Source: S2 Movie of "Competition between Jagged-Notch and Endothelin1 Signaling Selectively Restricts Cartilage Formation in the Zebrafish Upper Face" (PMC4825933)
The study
The authors ask how signalling pathways that pattern the pharyngeal arches (Jagged-Notch, Endothelin1, Bmp) relate to where and when neural crest-derived cells become cartilage in the zebrafish face. They use mutants, overexpression, RNA sequencing and live imaging.

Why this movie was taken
It is part of the basic description of normal cartilage differentiation, with no mutation or treatment described. A living, anaesthetised col2a1a BAC:GFP; sox10:DsRed fish was filmed by confocal microscopy. Green is GFP driven by col2a1a regulatory DNA, a chondrocyte reporter. Magenta is sox10:DsRed, which marks neural crest cells early, differentiating chondrocytes later, and also the ear. Layout, judged from the frames: top left green, top right magenta, bottom right merge, bottom left empty. A z-stack of about 150 µm was taken every 10 or 12 min (which one is not stated for this movie), from 48 hours post-fertilization for about 24 h. No clock, scale bar, structure names or body axes are printed.

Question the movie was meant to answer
Where and when does each reporter appear in the developing face, and how do the two compare?

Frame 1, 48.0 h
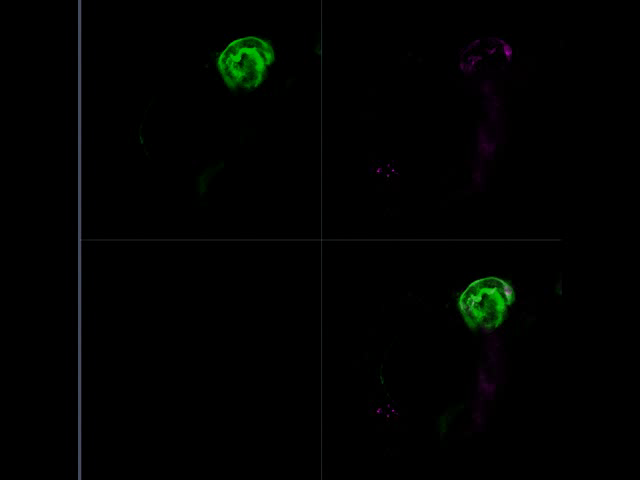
The system is the embryonic face, where neural crest cells that migrated into the pharyngeal arches pack into condensations and become chondrocytes. From other work, Sox9a switches on genes such as col2a1a, whose type II collagen forms the main fibrils of cartilage matrix; chondrocytes then stack and enlarge into rods and plates that will support the jaw and gills. Jagged-Notch, Endothelin1 and Bmp help decide which crest cells do this and when. This untreated fish sets the normal timetable: the GFP reports col2a1a regulatory activity, while sox10:DsRed marks crest origin and later differentiating chondrocytes.

At 48 h the face has barely begun. The ear is the exception: its wall and infolding ridges, probably the forming semicircular canals, already drive col2a1a strongly, with DsRed in patches, so this is otic rather than facial cartilage signal. Below the ear, DsRed-positive cells form a dim band, probably arch crest beginning to condense. GFP there is only a trace at mid-height, at the edge of detection, and absent from the ventral end. A faint GFP patch lies outside that band, below the eye; it could be early skull-base cartilage or other col2a1a-expressing tissue. The scattered DsRed spots farther forward are probably olfactory cells, since in other work Sox10-positive crest gives rise to microvillous olfactory neurons (PMC3601810). DsRed is therefore present through the band before clear GFP, but this early signal may be left over from the crest stage rather than a sign of cartilage.

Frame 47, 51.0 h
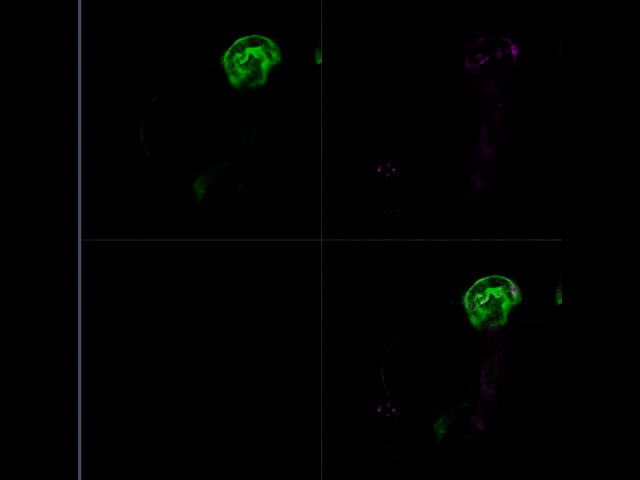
The first skeletal precursors outside the ear are strengthening their col2a1a programme, but unevenly. The GFP patch below the eye changes little at first, then brightens and becomes more compact from about 50 h, roughly doubling by 51 h. Such a gradual rise fits more cells switching on the reporter and GFP accumulating in each. An early trabecula of the skull base remains a plausible identity, but this patch has no visible DsRed, so the order "DsRed first" does not hold everywhere.

A second site now appears inside the arch band: a small GFP spot at its ventral end, absent at 48 h, becomes detectable at about 50 h and brightens. The mid-band GFP trace also strengthens, though it is still barely above background, so chondrocyte differentiation is probably starting separately in both places. Meanwhile DsRed falls by about a third in the middle of the band and a quarter near the ear, but not at the ventral end. Crest-stage sox10 expression is probably fading as the early protein turns over.

The ear's inner ridges change shape, consistent with semicircular canal morphogenesis. GFP also strengthens in a tissue behind the ear, probably pectoral fin cartilage, although only its edge is in view.

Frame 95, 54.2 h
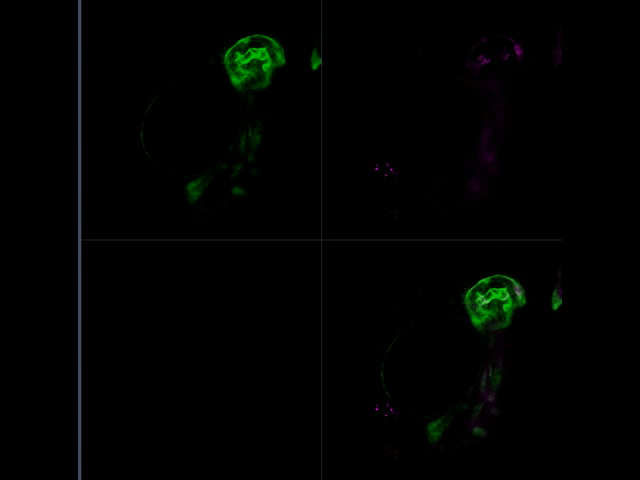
Crest cells along the arch band are now switching on the chondrocyte programme in separate places rather than as one sweeping front. Col2a1a-driven GFP strengthens in the compact spot at the ventral end and at mid-band, clear at both by about 52 h. The middle then resolves into parallel streaks, and from about 53.7 h more GFP-positive clusters appear between the two sites, with only a trace near the ear. Sox9a probably activates col2a1a in each condensation, under local arch signals this movie does not report. Separate foci suggest several future cartilages, so the band may hold hyoid and mandibular crest, and its narrowest streaks could be skull-base rods seen through the arch.

DsRed was already present there, but it does not follow one course. It rises by about half in the ventral part of the band, notably just below the broad streak, ahead of or together with GFP. Near the ear it keeps falling slightly. Some cells are therefore probably renewing sox10 while elsewhere the crest-stage signal still declines.

The presumed trabecula brightens and enlarges, still without clear DsRed. Behind the ear, the probable pectoral fin or girdle cartilage gains detectable DsRed after GFP; as this skeleton is not crest-derived (PMC3498280), DsRed there likely reports chondrocyte differentiation, not crest origin.

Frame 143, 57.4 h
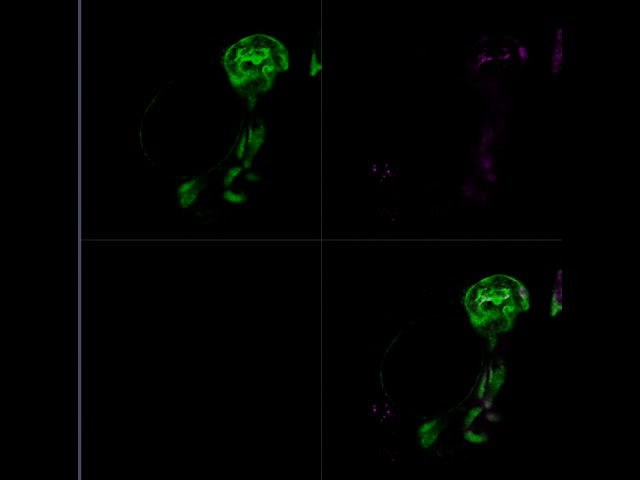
The arch crest is turning its scattered foci into separate cartilage elements. GFP rises steadily within each, the gaps stay dark and the edges sharpen, as expected if more cells in each condensation commit and GFP accumulates while cells between remain uncommitted, perhaps as future joints. The broad posterior streak, tapering ventrally, is probably the hyosymplectic; the oblique bar and elongating ventral bar are probably palatoquadrate and Meckel's cartilage, so the band contains mandibular crest too. A smaller focus behind them lags, perhaps ceratohyal. Two narrow streaks in front of the hyosymplectic point up toward a weak strand growing clearer beneath the ear; they may be trabecular rods of the skull base rather than arch cartilage.

DsRed resolves from a diffuse band into patches. It rises with GFP at the symplectic tip and the lagging focus and shows faintly along the narrow streaks, while fading near the ear. Yet in the presumed Meckel's cartilage GFP roughly doubles as DsRed falls by about a third, and in the palatoquadrate GFP triples while DsRed stays flat. The early DsRed is therefore probably leftover crest signal in these cells, and strong col2a1a activity does not need visible DsRed.

The presumed trabecula brightens, still without clear DsRed; the fin-region tissue gains DsRed. In the ear, a curled ridge appears, consistent with continued canal morphogenesis.

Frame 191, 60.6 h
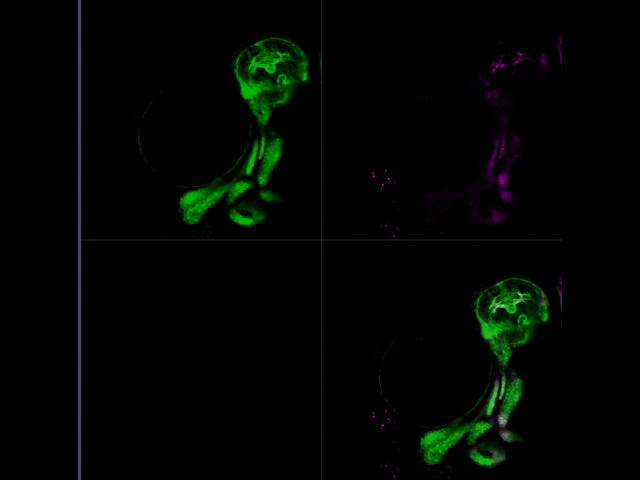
The chondrocyte programme is now spreading outward from established centres, while the whole skeleton swings relative to the eye. From about 58 h the ear, arches and skull base move backward and ventrally past an almost stationary eye; the hyosymplectic travels about a fifth of an eye width. This is probably the head straightening or rolling, with growth contributing. It matters for what appears next, because cartilage leaving the shadow of the eye or rising toward the objective would brighten without any change in expression.

The presumed trabecula's faint GFP tail fills into a tapering bar under the eye, mainly after 59.5 h; cells already in place probably switched on col2a1a, but unmasking could contribute. The ventral bar, probably Meckel's cartilage, gains a weaker posterior arm and curves almost into a ring, perhaps by adding a neighbouring condensation or because the opposite Meckel's cartilage shows through in projection. The probable ceratohyal elongates. Beneath the ear, the weak strand becomes a wedge joined to a brightening anteroventral ear wall, probably early capsule or skull-base cartilage in line with the narrow streaks.

DsRed also strengthens, along the narrow streaks, symplectic tip, ceratohyal and ring's posterior arm, and returns near the ear. A trace now follows the trabecula from about 60 h, long after GFP. Sox10 is probably being renewed in differentiating chondrocytes. The fin-region tissue mostly leaves view with the same swing, so its signal loss is not biological.

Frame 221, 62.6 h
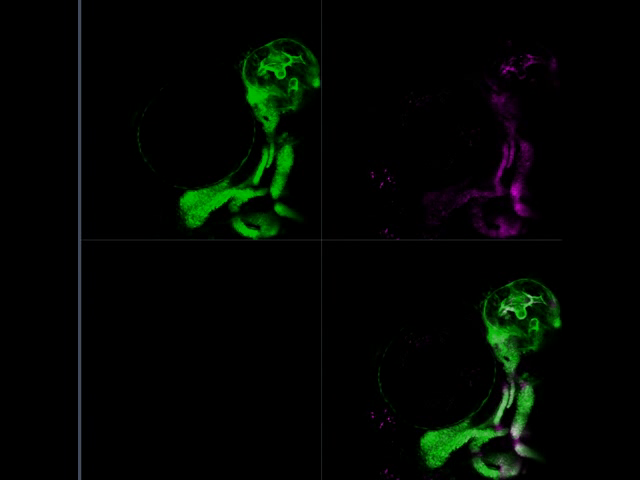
The arch cartilages are extending at their ends as cells at their margins probably join the programme, while the skeleton's swing past the eye continues. The probable palatoquadrate lengthens backward toward the symplectic tip, mainly after 61.3 h, and the probable ceratohyal also elongates backward. Faint GFP specks then appear above the hyosymplectic, near the ear; what they are is not yet clear. The ear and arches also move back from the trabecula's front, and the hyosymplectic shifts by about a seventh of an eye width against a still eye, so head straightening or rotation, growth and new differentiation all contribute to the apparent lengthening. The trabecula and palatoquadrate now appear joined, but this may be overlap in projection.

DsRed climbs steadily along the hyosymplectic, palatoquadrate and trabecula, strengthening the case for sox10 renewal in chondrocytes already expressing GFP. DsRed with very little GFP persists between symplectic and ceratohyal, probably marking future interhyal or joint cells that are delayed or held back; Jagged-Notch is a candidate, untested here.

The ear's curled ridge becomes a closed loop, as canal morphogenesis continues.

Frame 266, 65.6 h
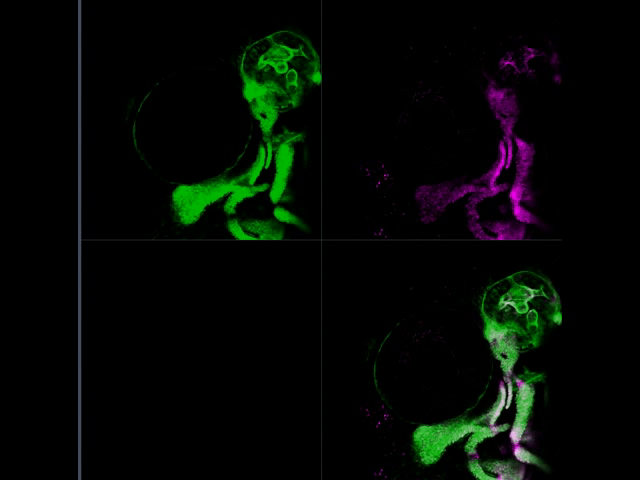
The cartilages already committed are maturing and joining up. DsRed climbs steadily through GFP-positive tissue, including the presumed trabecula and the wedge below the ear, so sox10 activity now follows col2a1a across much of the skeleton. A depth or display effect is less likely, because the rise is gradual, continues after the skeleton's swing past the eye has nearly stopped, and is not matched by the olfactory DsRed spots.

Both reporters now link the trabecula's rear to the front narrow streak, while the second streak meets the wedge. The two streaks are therefore probably trabecular rods of the skull base, although projection overlap remains possible.

The palatoquadrate's descending arm fills in and nears Meckel's cartilage, yet a narrow GFP-poor gap persists there and gains DsRed, probably the future jaw joint. The similar gap at the ceratohyal also persists, so both cell groups appear held back.

GFP specks above the hyosymplectic become a fan of thin strands reaching backward, with little DsRed. This may be the opercle bone or nearby connective tissue rather than cartilage; zebrafish osteoblasts elsewhere in the face can express col2a1a at low levels (PMC3314580). In the ear, the closed loop enlarges, as canal morphogenesis continues.

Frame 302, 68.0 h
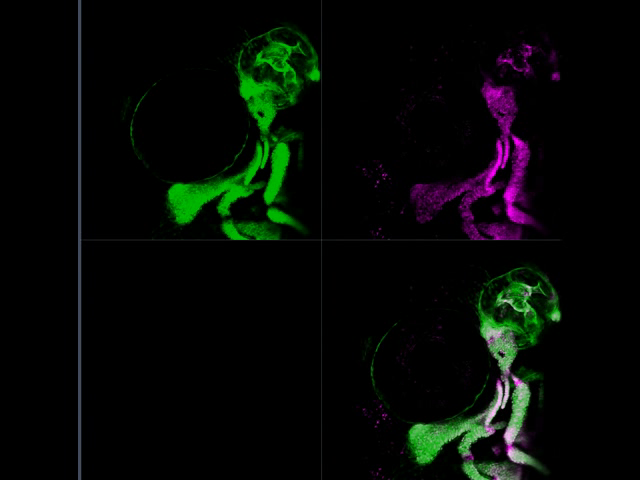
The facial pattern is now largely set, and the system is mostly maturing cartilage rather than founding new elements. GFP outlines change little, while DsRed continues its gradual rise in the trabecula and the wedge below the ear, again in tissue already expressing GFP. This supports sox10 renewal in chondrocytes.

The exceptions are the borders between elements. The gaps at the probable jaw joint and between symplectic and ceratohyal stay GFP-poor and DsRed-rich, as does the hyosymplectic's upper end beside the ear, perhaps its future skull articulation. Cells there are probably still held back. A small DsRed-positive cluster with only a trace of GFP also becomes clearer between the palatoquadrate and hyosymplectic; its identity is uncertain.

The wedge keeps a small hole while reporter rises around it, probably a foramen for a nerve or vessel. The palatoquadrate and hyosymplectic shift forward slightly more than the eye, consistent with jaw growth or head rotation. In the ear, the closed loop changes shape and merges in projection with neighbouring ridges as canal morphogenesis continues.

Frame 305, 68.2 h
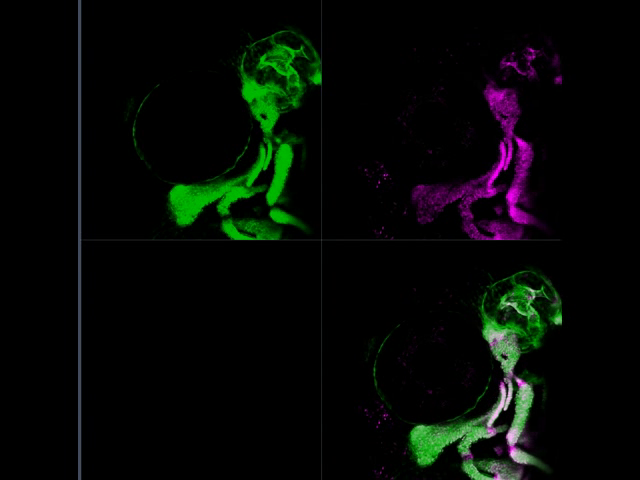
The facial skeleton does not visibly change its pattern over this single interval. Each cartilage keeps its outline and its balance of reporters, as expected if GFP and DsRed protein build up over hours and the chondrocytes are now mostly maturing. The DsRed-rich, GFP-poor cells at the probable jaw joint, between symplectic and ceratohyal, and at the hyosymplectic's upper end all persist, so none of these borders is visibly joining the cartilage programme yet.

The ear, eye and hyosymplectic move back together by a small amount, while the front of the trabecula and Meckel's cartilage hardly move. Growth is unlikely to do this within minutes, so the head has probably tilted or settled slightly. This makes jaw growth a less secure explanation for the forward shift I noted earlier. The tissue behind the ear is partly cut off by the same movement, so its loss does not report lower expression.

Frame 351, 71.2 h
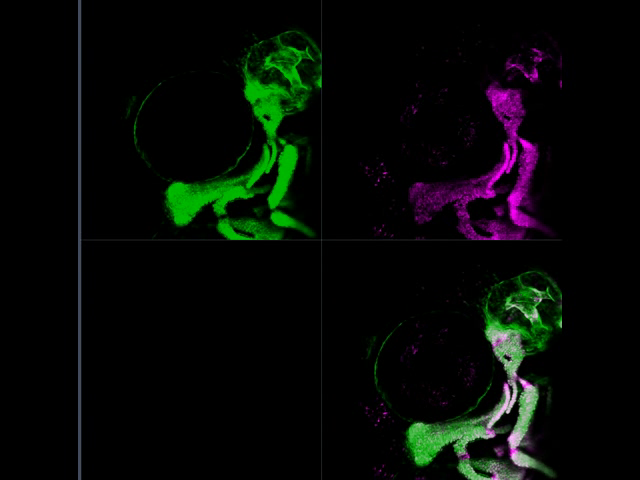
The cartilages keep maturing within the established pattern, and no new element is founded. DsRed rises by roughly a tenth in the trabecula's front and a fifth in the wedge and mid-hyosymplectic, all already GFP-positive, consistent with continued sox10 renewal. The wedge keeps its hole, and GFP fills more of the adjoining ventral ear wall, probably as the otic capsule differentiates. The DsRed-rich jaw-joint and interhyal regions still have little GFP, so they remain distinct from the cartilage they separate.

The skeleton also moves, but this is mostly posture rather than growth. After the head's small sudden shift at 68.2 h, the ear and hyosymplectic drift backward for about an hour and a half while the eye and the trabecula's front stay almost still. Then, at about 70.5 h, the palatoquadrate, hyosymplectic, skull-base rods and, less, the trabecula's front move forward within roughly 20 minutes as the eye slips slightly back. Chondrocyte enlargement or matrix secretion could not do this so quickly; jaw movement or a slight head tilt is more likely. Only a very slow forward creep of the trabecula's front is left as possible growth.

Around the eye, the col2a1a-driven rim becomes more continuous, probably in its outer coat. A ring of DsRed-channel specks also strengthens inside it; crest-derived pigment cells are possible, but iridophore reflection or autofluorescence could give the same signal.

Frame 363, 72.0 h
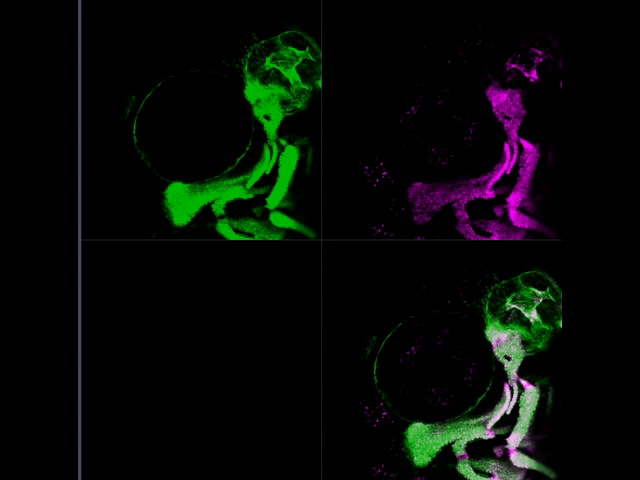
The skeleton ends the recording without a clear new event: the elements keep their outlines and the chondrocytes are mostly maturing. A small ragged GFP-positive spur shows at the forward corner of the hyosymplectic's ventral end, where DsRed was already strong, but only at the last time point. It emerges together with a tiny forward shift of the hyosymplectic, and GFP should not build up this much within minutes, so a shift in depth or movement during the stack explains it better than cells newly joining the cartilage. In other work the symplectic grows forward from this region as a rod of stacking chondrocytes, so later growth here is plausible, but this frame cannot show its start. The DsRed-rich cluster ahead of it stays a separate, dimly GFP-positive nodule; it could be symplectic precursors or a midline or opposite-side element seen in projection.

The jaw-joint gap stays GFP-poor and DsRed-rich, and the interhyal region remains a distinct border. The DsRed-channel specks in the eye dim slightly overall rather than continue rising, so their earlier increase should not be read as rising expression.

Overall, leftover crest DsRed is present before GFP in much of the arch, but the later DsRed rise in cartilage mostly follows GFP, as in the trabecula, so sox10:DsRed reports different stages in different places.

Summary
Facial cartilage forms when neural crest-derived cells condense and switch on genes such as col2a1a, probably through Sox9a. Here the face was built from separate foci rather than one sweeping front. At 48 h the ear already expressed the GFP strongly, the arches held a dim sox10:DsRed band with only a trace of GFP at mid-height, and a faint GFP patch marked the presumed trabecula. Between about 50 and 57 h, GFP arose in separate sites, which resolved into elements that were probably hyosymplectic, palatoquadrate, Meckel's cartilage and ceratohyal, beside two narrow skull-base rods. From about 58 to 64 h the skeleton swung backward and ventrally past the eye, probably as the head straightened or rolled, while elements lengthened and linked up and both reporters brightened. DsRed kept rising through cartilage that already expressed GFP after this swing had nearly stopped, probably as chondrocytes renewed sox10. From 68 to 72 h the pattern was largely stable. DsRed crept up, and the cartilages' small movements were mostly shifts of head or jaw. Borders at the probable jaw joint and interhyal region stayed DsRed-rich and GFP-poor.

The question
The movie answers this partly. In the arches DsRed is present first, throughout the band at 48.0 h, but it is probably left over from the crest stage: it fades by about a quarter to a third in the upper and middle band by 51 h. GFP then appears ventrally at about 50 h, strengthens at mid-band by about 52 h, and fills distinct elements by 57.4 h. The second, chondrocyte-stage rise of DsRed mostly follows GFP by hours: in the middle of the hyosymplectic GFP is visible by about 52 h but DsRed climbs only from about 59–60 h, and in Meckel's cartilage DsRed falls while GFP rises. The presumed trabecula shows GFP at 48.0 h but DsRed only from about 60 h. The symplectic tip is an exception, where DsRed rises with or before GFP. By 68.2 and 72.0 h the reporters overlap through most cartilage, except at DsRed-rich borders. The ear expresses both from the start. Exact onset times remain uncertain because detection limits, slow fluorescent protein turnover, the head's movement past the eye and display saturation intervene. Element identities are my inference, and one fish gives no measure of variation.

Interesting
1. The border at the probable jaw joint has little GFP from about 62 to 72 h, while DsRed climbs there from about 64 h. Its cells may be joint progenitors held back from chondrogenesis; in other work Nkx3.2 keeps this joint open (PMC8376051). I am fairly sure of the pattern but unsure of the cause. Photoconverting these cells and staining for nkx3.2, then altering Jagged-Notch or Bmp signalling, would test this.

2. The presumed trabecula shows GFP about 12 h before DsRed. Its precursors may lose early sox10 and regain it as chondrocytes, or their DsRed may lie below detection or be hidden by the eye until the head turns. I am moderately sure of the order. Crest lineage tracing with in situ hybridization for sox10 and col2a1a at 44–62 h would separate these.

3. Thin GFP-positive strands fan backward above the hyosymplectic by 65.6 h, with little DsRed. They may be early opercle osteoblasts, since zebrafish osteoblasts can express col2a1a (PMC3314580), or connective tissue using col2a1a regulatory DNA. I have low confidence in the identity. A sp7 reporter, alizarin red staining and col2a1a in situ hybridization would test it.

